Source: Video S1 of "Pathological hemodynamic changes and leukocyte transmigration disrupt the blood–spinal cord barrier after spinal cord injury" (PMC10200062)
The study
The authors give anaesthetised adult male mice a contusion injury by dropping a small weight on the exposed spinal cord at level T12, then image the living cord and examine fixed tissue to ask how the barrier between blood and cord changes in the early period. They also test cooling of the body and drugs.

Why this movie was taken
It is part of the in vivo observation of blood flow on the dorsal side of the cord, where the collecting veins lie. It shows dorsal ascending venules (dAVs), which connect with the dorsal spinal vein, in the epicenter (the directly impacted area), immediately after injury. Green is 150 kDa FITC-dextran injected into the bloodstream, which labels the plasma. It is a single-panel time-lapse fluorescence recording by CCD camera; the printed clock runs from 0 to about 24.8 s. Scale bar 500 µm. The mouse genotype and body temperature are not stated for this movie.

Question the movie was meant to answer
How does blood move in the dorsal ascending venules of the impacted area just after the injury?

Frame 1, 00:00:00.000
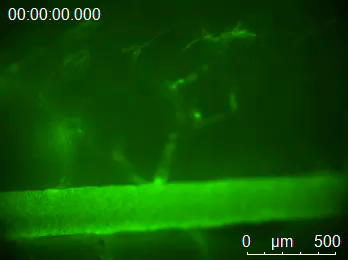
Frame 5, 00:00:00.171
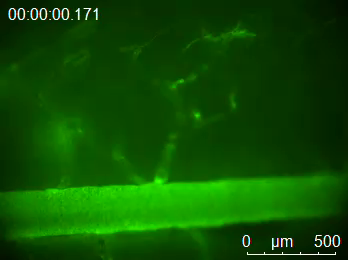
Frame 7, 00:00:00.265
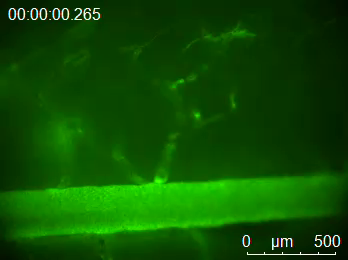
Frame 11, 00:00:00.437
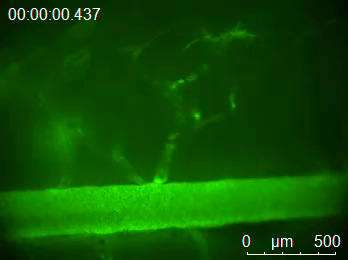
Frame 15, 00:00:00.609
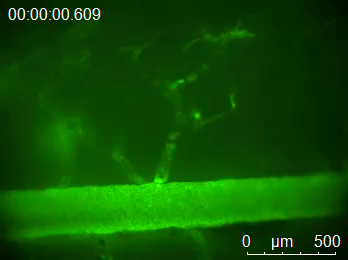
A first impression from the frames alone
Two venules with almost the same outlet are in different flow states: one in stasis, its neighbour draining. Seen: the larger tributary keeps its plasma cap, upstream break and column grain for nearly 25 s. The adjacent tributary passes plasma streaks toward the vein at about 15-30 µm/s, and grain along the vein margin flows past both mouths at about 200-260 µm/s. Established: neighbouring mouths on one vein should face nearly the same outlet pressure. Inference: raised vein pressure alone cannot explain the difference. A local red-cell jam, clot, constriction or compression, or lost inflow to that branch is more likely. Impact stasis may therefore be decided branch by branch. There is no pre-injury record of these vessels.

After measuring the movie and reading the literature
Neighbouring injured-cord veins: one stopped, one creeping
In one mouse, in 25 seconds of film just after a spinal cord blow, blood in one small vein and its visible upstream limbs does not move, while a small vein joining the main vein about a tenth of a millimetre away creeps forward at about 18 µm/s; the film cannot tell why they differ.

The cause is untested: there is no cell, platelet or fibrin label, no pressure and no pre-injury view. What follows is one pair of venules in one mouse.

Two venules enter the dorsal spinal vein about 115 µm apart. The first reader said one is in stasis while the other drains. That is confirmed. In the larger tree, 5 of 5 segments show no cycle out of 33 faster than 2 µm/s and at most 1.7 µm of shift in 19 s; injected shifts of 0.1-0.5 px are recovered. With the fixed pattern removed, 3 of 3 segments still peak at zero, though some half-movie windows are too weak to count. The smaller neighbour carries clumps toward the vein at about 18 µm/s (r 0.71; shuffled order at most 0.24). A correlator that keeps the vessel outline missed most of this (median 1.0 µm/s), but the kymograph streaks are plain. Grain along the vein margin passes at about 180-330 µm/s.

The contrast should not be overstated. The creeping branch moves at about 1% of the normal venule speed the authors plot. Of two opposite branches, one drains at well over 100 µm/s by weak correlation, and the other is still for 8 s and then restarts unaided. So of four trees measured, each is in a different state.

The interpretation is partly supported. A shared outlet pressure alone does not separate the trees. But flow depends on upstream pressure as well. Unequal inflow, with or without a raised outlet pressure, could stop one tree first without a clot, and slow blood aggregates and resists restarting. A plug at the junction is nearly as likely: all measured limbs are still, and a dark break lies where they meet. That break looks filled later, yet two points in it stay dim, so it may be a bend.

In Video S2, minutes later, grain along the lower trunk is halved (6.8 to 3.3) and matches the earlier pattern at r 0.60 against 0.93 within Video S1; signal in both trunks loses memory faster. This agrees with the clearance the authors state. The side branch changes little, and the fast-fluctuation test did not help.

The paper already reports transient dAV stasis or clots here, but in what I read and viewed does not compare neighbours. Reversible single-vessel blocks are known after mild brain trauma, and single spinal venules have been clotted by laser. I call this a real, modest new case of a known kind.

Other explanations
1. Local red-cell plug or clot at the junction of the large tree (about 35%). For: 5 of 5 measured segments are still, their limbs meet at the dark break, one plug would explain all, and the break looks filled in S2. Against: no clot label; at two points in the break the vessel stays dim in S2 too (3 and 6 grey levels above background in S1, 10 and 5 in S2), so a deep bend or crossing vessel is possible; S2 haze helps filling.
2. Local compression or constriction (about 5-10%). For: impact site. Against: no evident narrowing at the mouth by eye (not measured); authors find dAV diameter unchanged (Fig. 4e), though not at this instant.
3. Raised vein pressure. Partly agree with the reader: the mouths face similar outlet pressure. But drive also depends on upstream pressure, so raised outlet pressure plus uneven inflow could stop one tree first. Weakened, not excluded; no pressure was measured.
4. Tracer effect (untested): large dextrans promote red-cell aggregation (Dextran 500, abstract); 150 kDa dextran might deepen stasis.
5. Coding, drift or focus artefact: under 5% for the main contrast. The neighbour under the same coding moves; injected shifts are recovered. The stepwise look of the creep may be coding.
6. Fast flow hidden under a fixed wall pattern: unlikely, since the trunk grain does not carry over fully to S2; but the fast-fluctuation test went the other way for the lower trunk (1.37% in S1, 1.03% in S2) and so does not help.

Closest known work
PMC10200062 (opened): the source; nearest. Same vessels, transient dAV stasis or clots. Left as new: the measured contrast between one stopped tree and its creeping neighbour.
PMC7077429 (opened, passages): mild brain trauma in mice; transient capillary microthrombi (n = 2 mice) clearing in about 10-30 min; venule velocity falls modestly (87% at 30 min). Same: reversible, sporadic block of single vessels after trauma. Differs: brain, capillaries, from 30 min.
PMC11014502 (opened, passages): photothrombotic clot of a single mouse spinal ascending venule, static red cells in lumen. Same vessel type; differs: laser clot, no contusion.
PMC4605724 (search abstract; word search inside found no match): dextran-induced aggregation and venular network flow at lowered arterial pressure; no injury.

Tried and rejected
Fixed-pattern persistence as a flow test: high even in S2, because the vessel outline dominates. Outline-kept correlation for the small branch: biased to zero. Fast-fluctuation S1 against S2: not discriminating. Pixel-patch comparison for grain loss: small and side branches also matched well (0.86), so I used axial grain; there the small branch matches S2 at r 0.92 although it moves, meaning outline still enters this test, and only the drop in the trunks is used. Automatic S2 velocities: no slope at half the frames. Breathing-driven steps in the small branch: not separable from coding. Video S3 as control: too slow.

